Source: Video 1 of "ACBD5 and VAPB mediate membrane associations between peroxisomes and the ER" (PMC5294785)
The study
The authors work with cultured mammalian cells and ask whether the peroxisomal membrane protein ACBD5 and the ER protein VAPB have a part in the physical association between peroxisomes and the ER, and what this means for peroxisome behaviour.

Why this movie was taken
It is the control for a live-imaging comparison with fibroblasts in which ACBD5 is silenced by siRNA (Video 2). Human skin fibroblasts express GFP-PTS1, a GFP targeted to the peroxisome matrix, so green marks peroxisomes; the ER and other structures are not labelled. The caption does not say whether this cell is untreated or received control siRNA. Single panel, spinning-disk microscope, 60x objective, 37°C. The methods give 250 stacks of nine planes (0.5 µm, 100 ms exposure) in a continuous stream; this file has 124 frames. The frame interval is not stated, how the planes were combined is not stated, and no clock or scale bar is visible in the frames supplied.

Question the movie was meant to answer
How do peroxisomes behave over time in a control fibroblast, including whether, how far and how fast individual ones move?

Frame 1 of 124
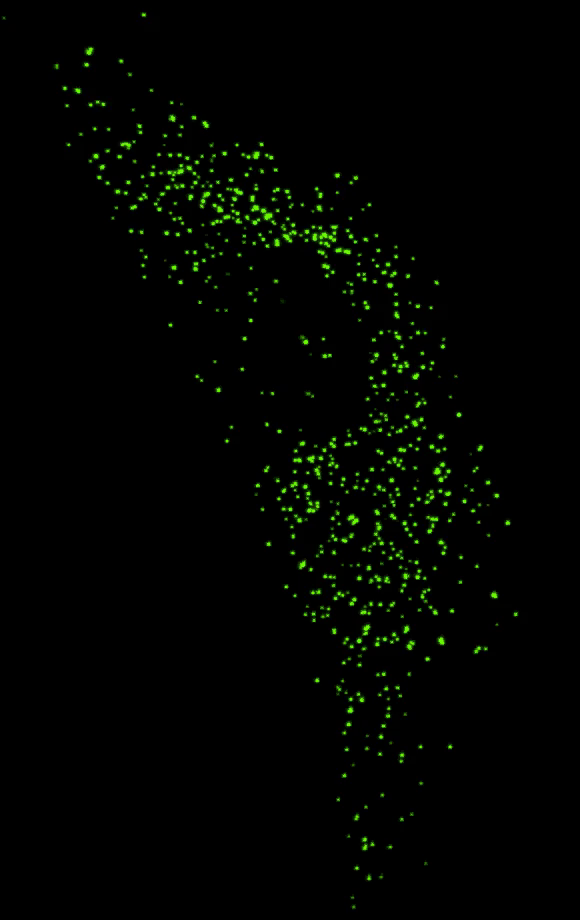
This fibroblast carries more than six hundred separate peroxisomes, small single-membrane organelles that break down very-long-chain fatty acids and handle hydrogen peroxide. In mammalian cells, the receptor PEX5 recognises the PTS1 signal and delivers cargo into the peroxisome matrix. Here GFP-PTS1 sits in sharp puncta, so import is working; how much GFP stays in the cytosol cannot be judged, because the dark level of this movie is cut to zero. Most peroxisomes look round and single rather than elongated or networked, though some lie so close together that they cannot be told apart.

The population extends through the cell body into both tapering ends. It is dense on either side of a large oval region that is probably the unlabelled nucleus; the few peroxisomes within that outline probably lie above or below it, if the planes were projected together.

From other work, mammalian peroxisomes mostly jiggle locally, while a minority run along microtubules, driven by kinesin and dynein. Many also lie against the ER, which supplies and exchanges lipids with them. ACBD5 on peroxisomes can bind VAPB on the ER through an FFAT-like motif. If that link physically holds peroxisomes, losing ACBD5 should free them to move more. This control cell provides the baseline, but a single frame cannot yet show which peroxisomes are held and which are travelling.

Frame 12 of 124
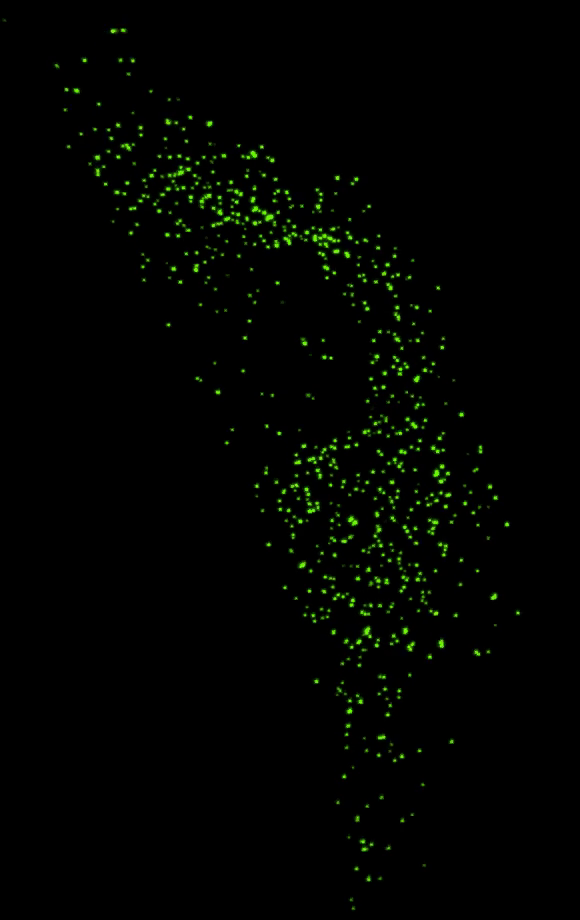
Most peroxisomes are holding their positions and only jiggling. In the dense lobe beyond the nucleus and in the sparse group within the nuclear outline, the arrangement at frame 1 is still recognisable at frame 12, with neighbours shifting by about a peroxisome's width or less. ACBD5–VAPB links to the ER could restrain them, but so could cytoskeletal attachments or crowded cytoplasm, and the ER is not labelled here.

The upper tapering end is the lively exception. A solitary peroxisome beyond it runs inward roughly ten peroxisome widths between frames 2 and 5, stretched along its path in frame 3, and stops beside a resident peroxisome. A second leaves a group of three and runs about six widths toward the cell body between frames 5 and 8. Such fast, straight, inward runs fit dynein pulling along microtubules, though neither is visible.

Another group goes the other way: a bright clump resolves into two peroxisomes by frame 4 and the two move outward together, fastest between frames 9 and 12, which suggests kinesin. Neighbours stay put throughout, so this is not the whole cell end shifting. The separation is probably two adjacent peroxisomes moving apart, but fission cannot be excluded.

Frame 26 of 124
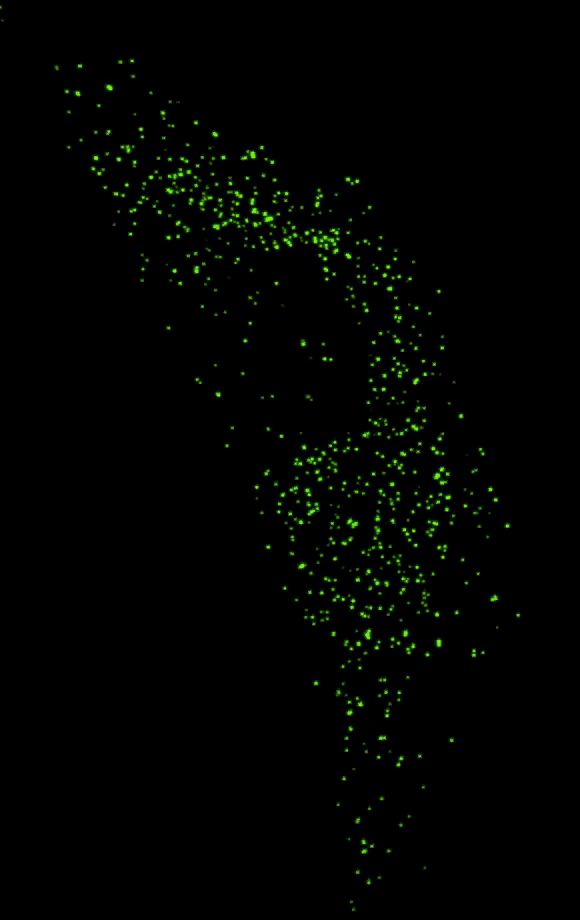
The peroxisomes that had travelled outward in the upper tapering end now reverse. The two peroxisomes at the outer edge in frame 12 are caught on the way back in frame 13 and lie closer to the cell body in frame 14. They slow, merge into one bright clump by about frame 18, and halt from about frame 19. Most of the roughly ten-peroxisome-width return occurs between frames 12 and 14, while neighbours barely shift. Such a fast, directed run fits dynein pulling along a microtubule, perhaps followed by detachment or tethering. Looking like one clump again weakens fission as the explanation for the earlier separation.

Deeper in the same end, a peroxisome runs about six widths between frames 16 and 20, so runs are brief but recur here.

At the cell margin above the nucleus, one peroxisome steps toward a neighbour and from frame 21 keeps a steady spacing of about two widths from it. That gap argues against direct contact; both may be held by the same unseen structure.

Elsewhere the pattern persists, including over the nucleus, so long runs remain rare. What restrains the majority is still unresolved.

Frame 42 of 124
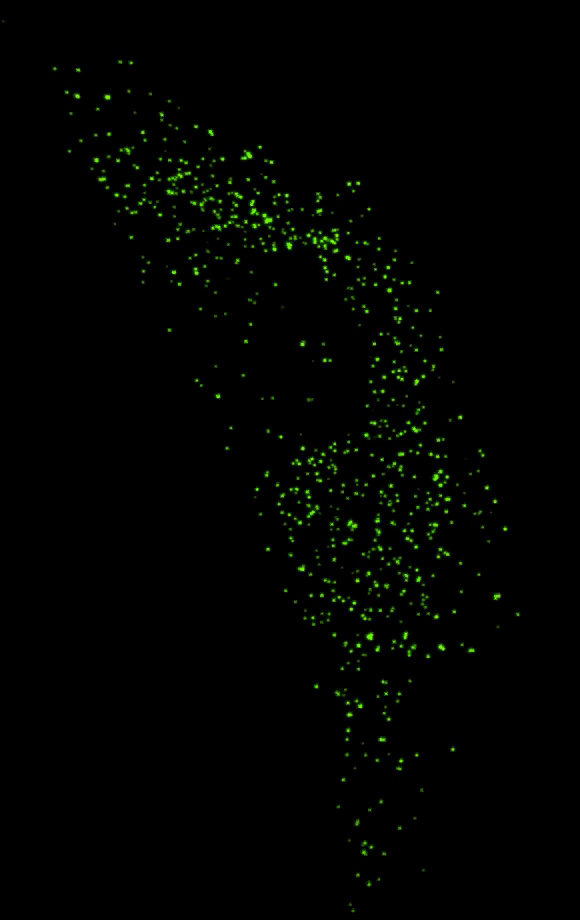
The fibroblast remains in its mostly restrained state: the peroxisomes of the dense lobe and those over the nucleus keep nearly the same arrangement across all 16 frames, so most make only small local movements. This persistence fits attachment, to the ER or to the cytoskeleton, but crowded cytoplasm could also slow them.

In the upper tapering end, the clump that had run back and stopped moves again, creeping toward the cell body by about two peroxisome widths, mainly between frames 29 and 37, then stopping. Its halt was therefore a pause rather than a permanent arrest. The cell or stage drifts the same way by only a fraction of a width, so drift explains little of this. Weak or intermittent dynein pulling against a tether is possible, as is drag from moving cytoplasm or cytoskeleton.

Near the tip of the same end, a dimmer peroxisome also moves inward, covering about three widths between frames 38 and 42 in small steps while the two adjacent peroxisomes at the tip stay put. It moves faster than the clump but much slower than the earlier runs, which covered several widths in one frame; no run of that kind appears in this stretch.

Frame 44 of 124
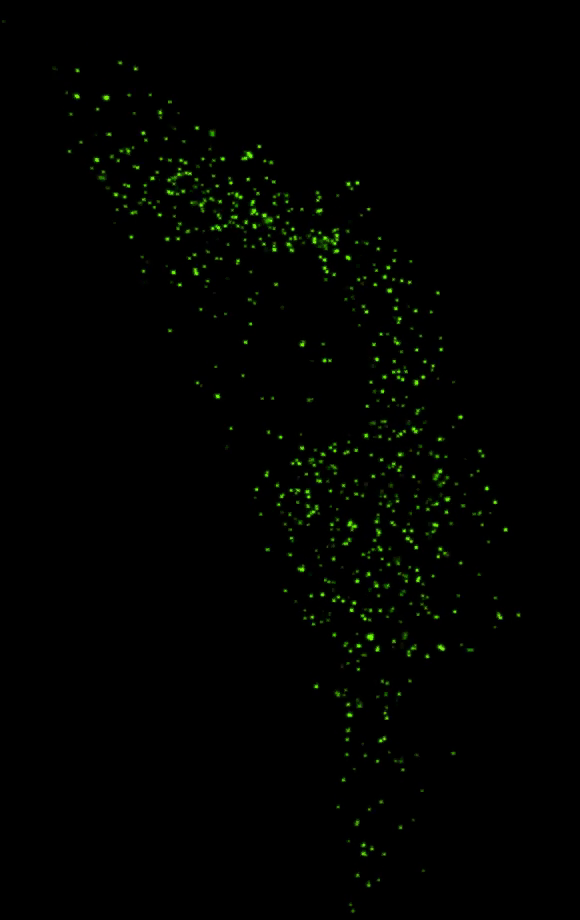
Two peroxisome groups at the cell's edges break from the restrained state while the bulk stays put. At the outer margin of the dense lobe, a bright clump moves about four peroxisome widths away from the nucleus in two frames, at about the same speed in each step. A dim peroxisome remains near its starting place, and the moving part lengthens by frame 44. Close neighbours hardly shift, so this is not flow of the whole margin. A motor pulling along a microtubule, probably kinesin given the outward direction, would explain the run. Leaving one peroxisome behind suggests neighbours that were held differently, although fission cannot be excluded.

Near the tip of the upper tapering end, one of two adjacent peroxisomes steps toward the cell body between frames 43 and 44 while its partner stays.

The widespread fainter signal at frames 43 and 44 is probably an imaging effect, not loss of matrix GFP, because all regions dim together.

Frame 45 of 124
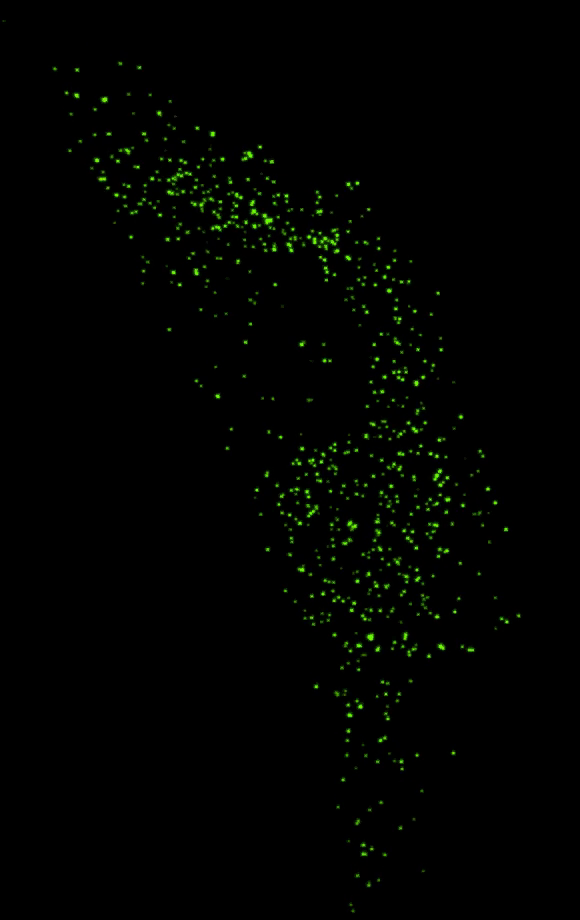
The run at the dense lobe's margin has not simply ended: the lengthened group resolves into two peroxisomes that now behave differently. One stops about where the group was at frame 44, while the other advances a further width or more, and the dim peroxisome they left behind stays. A motor that keeps hold of one peroxisome while its companion lets go or catches on a tether would split a travelling group in this way. Both were probably already separate organelles lying side by side, because the group was elongated, but fission under tension cannot be excluded.

A compact clump nearer the lobe's lower edge and its dim neighbour hardly move, so the movement belongs to this one group rather than to the whole margin.

Most other peroxisomes keep their arrangement. Their GFP-PTS1 signal is brighter again throughout the cell, which supports reading the dimming at frame 44 as an imaging effect rather than matrix protein loss.

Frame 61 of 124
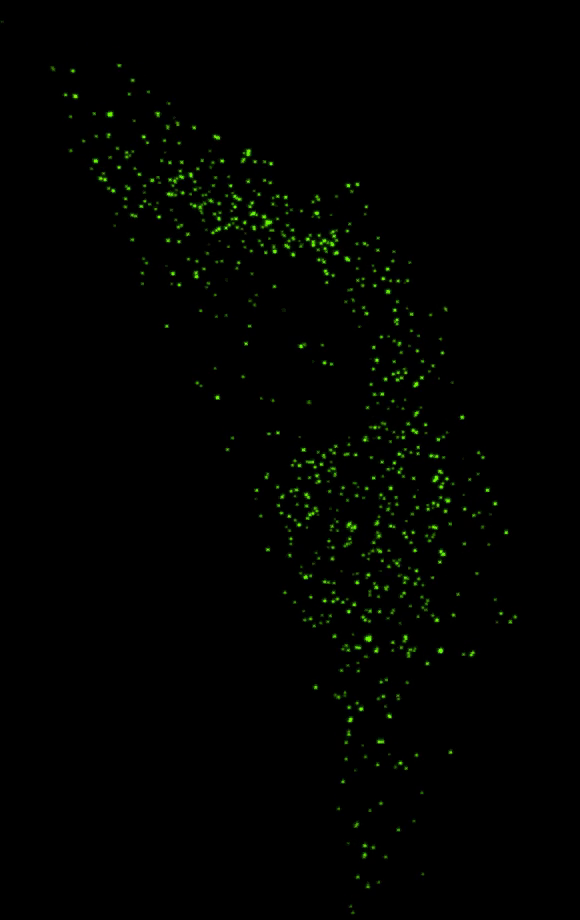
The two peroxisomes that ran outward together at the dense lobe's margin have parted for good reasons of their own: one stays where it stopped, while the other keeps moving. The leader advances about two more widths by frame 48, runs back about four widths to sit beside a resident neighbour by frame 53, then goes out again by frame 56. Such shuttling fits opposing motors, or a motor working against an elastic tether.

The clump in the upper tapering end, probably the same one as before, has resumed creeping toward the cell body, so its last halt was another pause. It gains about three peroxisome widths, with clearer steps around frames 50–53 and 56–58. This is far slower than its run between frames 12 and 14. The peroxisome that stepped away from its partner near the tip at frame 44 also ends about three widths inward, yet other close neighbours barely move, so local flow of actin or cytoplasm is possible but not general. Deeper in this end, another peroxisome runs outward about five widths between frames 49 and 52.

Above the nucleus, the two peroxisomes at the margin keep their two-width spacing, as most peroxisomes do with their neighbours. That persistence fits stable attachment, but does not show whether ACBD5–VAPB provides it.

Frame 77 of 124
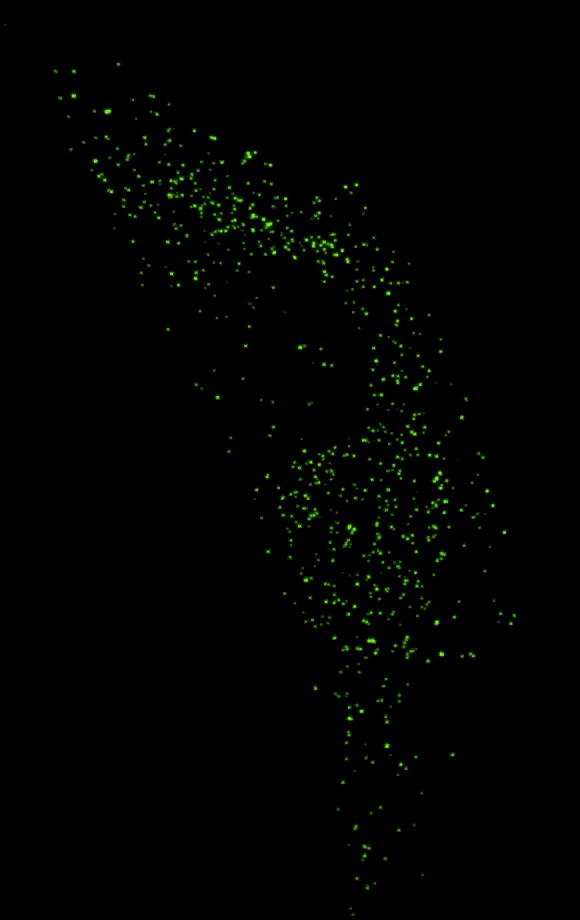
A peroxisome makes one of the longest runs in the movie so far while most of the population holds its neighbourhoods. It starts at the cell edge beside the nucleus and travels along that edge toward the dense lobe, about twelve peroxisome widths between frames 63 and 69, at roughly two widths per frame. It then slows sharply, creeping a few widths more by frame 75 and hovering there. The steady speed and long, straight path fit a motor on a microtubule, and the slowing fits a change to tethering or competing motors.

In the upper tapering end, the peroxisome that left its partner at frame 44 moves about five widths toward the cell body, mostly after frame 66, and comes to rest beside a neighbour. Dynein could power this inward travel. At the dense lobe's outer edge, a peroxisome moves about two widths to lie beside another, mainly after frame 72.

The bright clump in the upper end gains no clear further ground inward. Most peroxisomes over the nucleus barely shift, but one at the edge of its outline creeps away from the dense lobe and across the nuclear region, about a fifth of a width per frame or less. This is far slower than the runs and against the cell's overall drift, so it may ride on slowly moving ER or cytoskeleton.

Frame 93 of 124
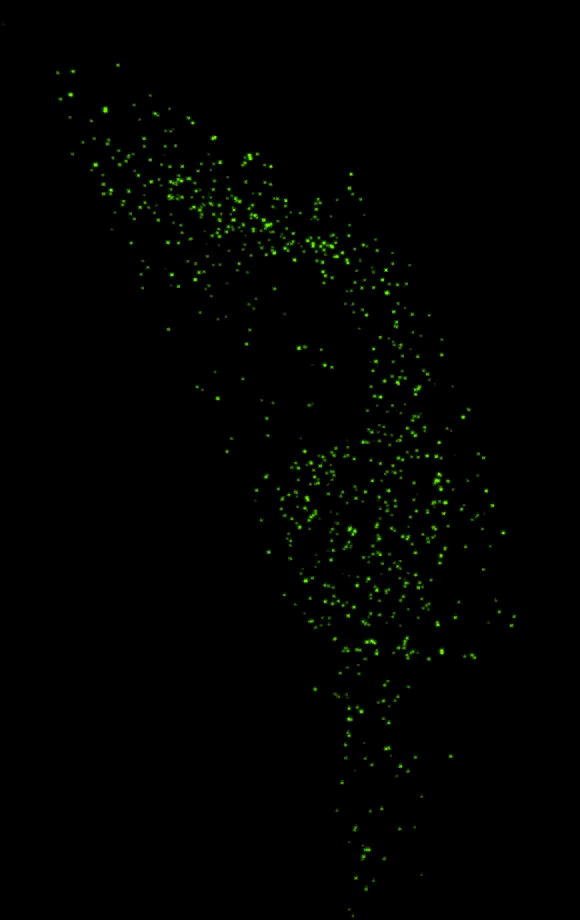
Peroxisomes at the margins make short excursions, while one over the nucleus keeps creeping. Above the nucleus, the two peroxisomes that had kept a two-width spacing since about frame 21 lose it: between frames 88 and 93 one swings outward past the other, ending about three widths away, while its partner hardly shifts. A motor could have pulled it, or a tether loosened; the unequal partners argue against drift of the whole margin.

Along the upper tapering end's margin, one of two neighbouring peroxisomes darts outward by frame 86, is back beside its neighbour by frame 88, then both lie out again by frame 93. Their earlier separation makes fission at this point unnecessary. Deeper in that end, a peroxisome runs about six widths between frames 77 and 81.

The peroxisome that crept onto the nuclear region from its edge moves about two widths farther from the neighbour it had been beside, in nearly the same direction throughout.

The peroxisome that ran along the edge beside the nucleus backs up slightly, then settles two widths from a resident near the dense lobe. The bright clump in the upper end gains no ground inward. Most others keep their neighbourhoods, showing restraint without identifying its cause.

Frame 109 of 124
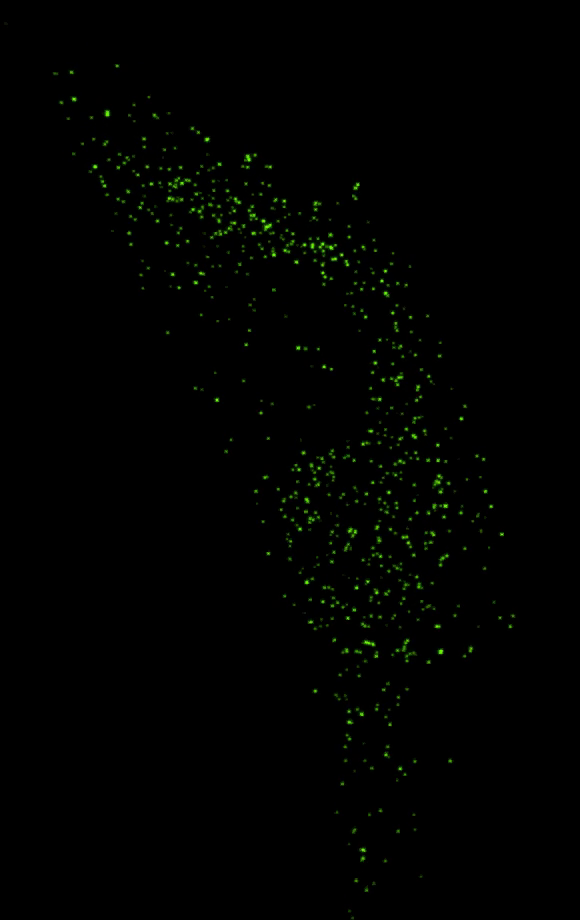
Peroxisomes at the fibroblast's margins now reverse direction, so their earlier separations were excursions rather than lasting relocations. Above the nucleus, the peroxisome that had swung outward comes back, about half of its way by frame 96 and the rest slowly, and by frame 109 the two lie side by side, closer than at any earlier time. Dynein could power the return, but an elastic tether or a recoiling ER tubule could also do so, and the slowing approach cannot distinguish these.

Along the upper tapering end's margin, the two peroxisomes that had moved outward step back toward the cell body by frame 96. One then moves to and fro beside the next bright clump, near it at frames 100–101 and apart again by frame 104, while that clump shifts outward by about one width. Such brief proximity need not mean contact.

At the opposite edge of the same end, a peroxisome runs about four widths toward the cell body between frames 93 and 98. Over the nucleus, the slowly creeping peroxisome gains about two more widths and then stops near a dim pair.

The larger bright clump and a peroxisome near the tip shift inward by about one width or less, which suggests local drift. Most others still keep their neighbourhoods.

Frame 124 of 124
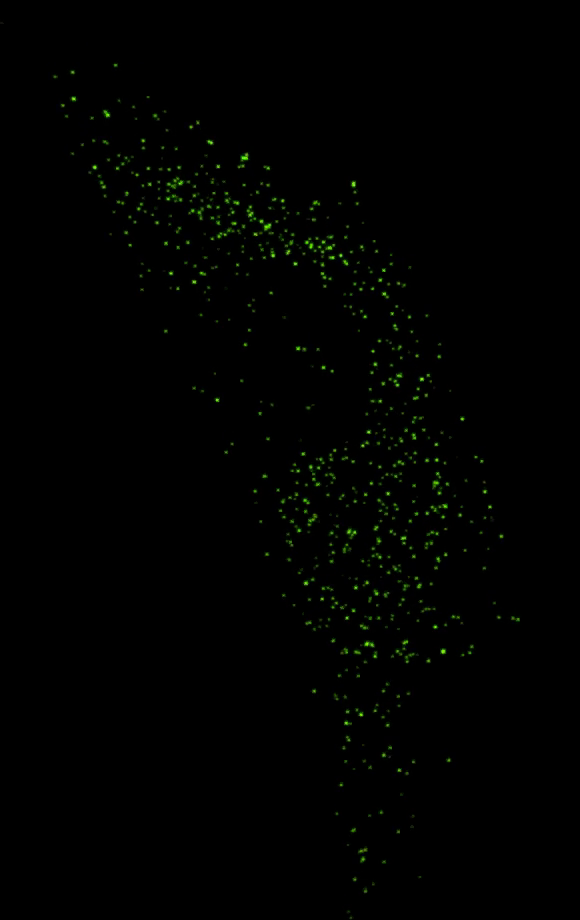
In this last stretch the fibroblast's peroxisomes mostly hold their neighbourhoods, while a few at the margins come together. Above the nucleus, the peroxisome that had returned to its long-lasting partner draws closer still. From about frame 114 the two often cannot be resolved, and by frame 124 they form one compact bright spot above a dim neighbour. Overlap is likelier than fusion, because mature mammalian peroxisomes are not known to merge their matrices.

At the dense lobe's outermost edge, two peroxisomes about two widths apart come to lie side by side, mostly early in the interval. Along the upper tapering end's margin, another probably steps outward by about two widths, mainly after frame 119. Motors or local tether movements could explain these steps.

The bright clump in the upper end stays halted, and the group over the nucleus keeps its arrangement. This control baseline is thus local jiggling with rare, often reversible excursions. Whether ACBD5–VAPB imposes it requires the silenced cells.

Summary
Peroxisomes move through a balance between motors, which carry them along microtubules, and restraints such as ER tethers, cytoskeletal attachments or crowding. In this fibroblast, GFP-PTS1 marks more than six hundred mostly round, separate peroxisomes, so matrix import works; the dark level is cut to zero, so a faint cytosolic pool could be hidden.

Restraint dominates throughout. Most peroxisomes over the probable nucleus and in the dense lobe remain recognisable neighbours from frame 1 to 124, despite local jiggling and a slow shared drift of the cell or stage of about two peroxisome widths.

A few escape, most often in the upper tapering end and at the margins. There, one peroxisome ran inward between frames 2 and 5, and a clump moved outward by frame 12, ran back by frame 14, then alternated between creeping and pausing before halting after frame 61. At the lobe's margin, a group ran outward from frame 42 and split at 45: one peroxisome stopped, the other shuttled on. Another ran along the edge beside the nucleus between frames 63 and 69. GFP signal falls steadily to about 40% while the number of peroxisomes stays the same, which fits bleaching, not lost import.

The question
The movie answers mostly in relative terms. Once shared drift is removed, a typical peroxisome shifts by about a quarter of its width over 16 frames, and only about one in twenty positions is left empty by more than one width. Runs are brief: about two widths per frame at the lobe's margin and along the nuclear edge, and up to several widths per frame in the upper end, covering four to twelve widths before stopping. Many reverse.

Absolute speeds and distances cannot be given without a frame interval or scale, and crowding makes tracking uncertain. Projection could also hide vertical movement. In the ACBD5-silenced cell of Video 2, peroxisomes more often leave their places from one frame to the next (about 8% against under 1% here). That agrees with the reported increase in motility after ACBD5 knockdown in human fibroblasts (PMC6307868), but it is one cell each, and flicker of dim spots adds to the count. The ER is unlabelled, so this movie cannot show ACBD5–VAPB acting as the restraint.

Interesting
1. Two peroxisomes above the nucleus kept a steady two-width spacing (21–88), swung to three (93), then closed until they overlapped (109–124). A steady gap suggests that both were held by the same unseen structure, perhaps an ER tubule, rather than by each other. I am confident of the spacings, but not of any contact. Two-colour super-resolution imaging of peroxisomes and ER could test this.

2. The same peroxisomes switch between running, creeping and pausing: the upper-end clump (12–61), the edge runner (63–85) and the leader of the lobe group (42–56). This suggests that motors and restraint compete on each organelle. I am fairly sure of the switching, less so of its cause. Faster tracking with labelled microtubules, plus acute dynein inhibition or ACBD5 depletion, could separate these forces.

3. One peroxisome crept steadily across the nuclear region by about seven widths, mostly between frames 42 and 105, over ten times slower than the runs and while its neighbours stayed. I am sure of the track. It may ride on moving ER or cytoskeleton rather than walk along a microtubule; imaging the ER and microtubules with it would tell.

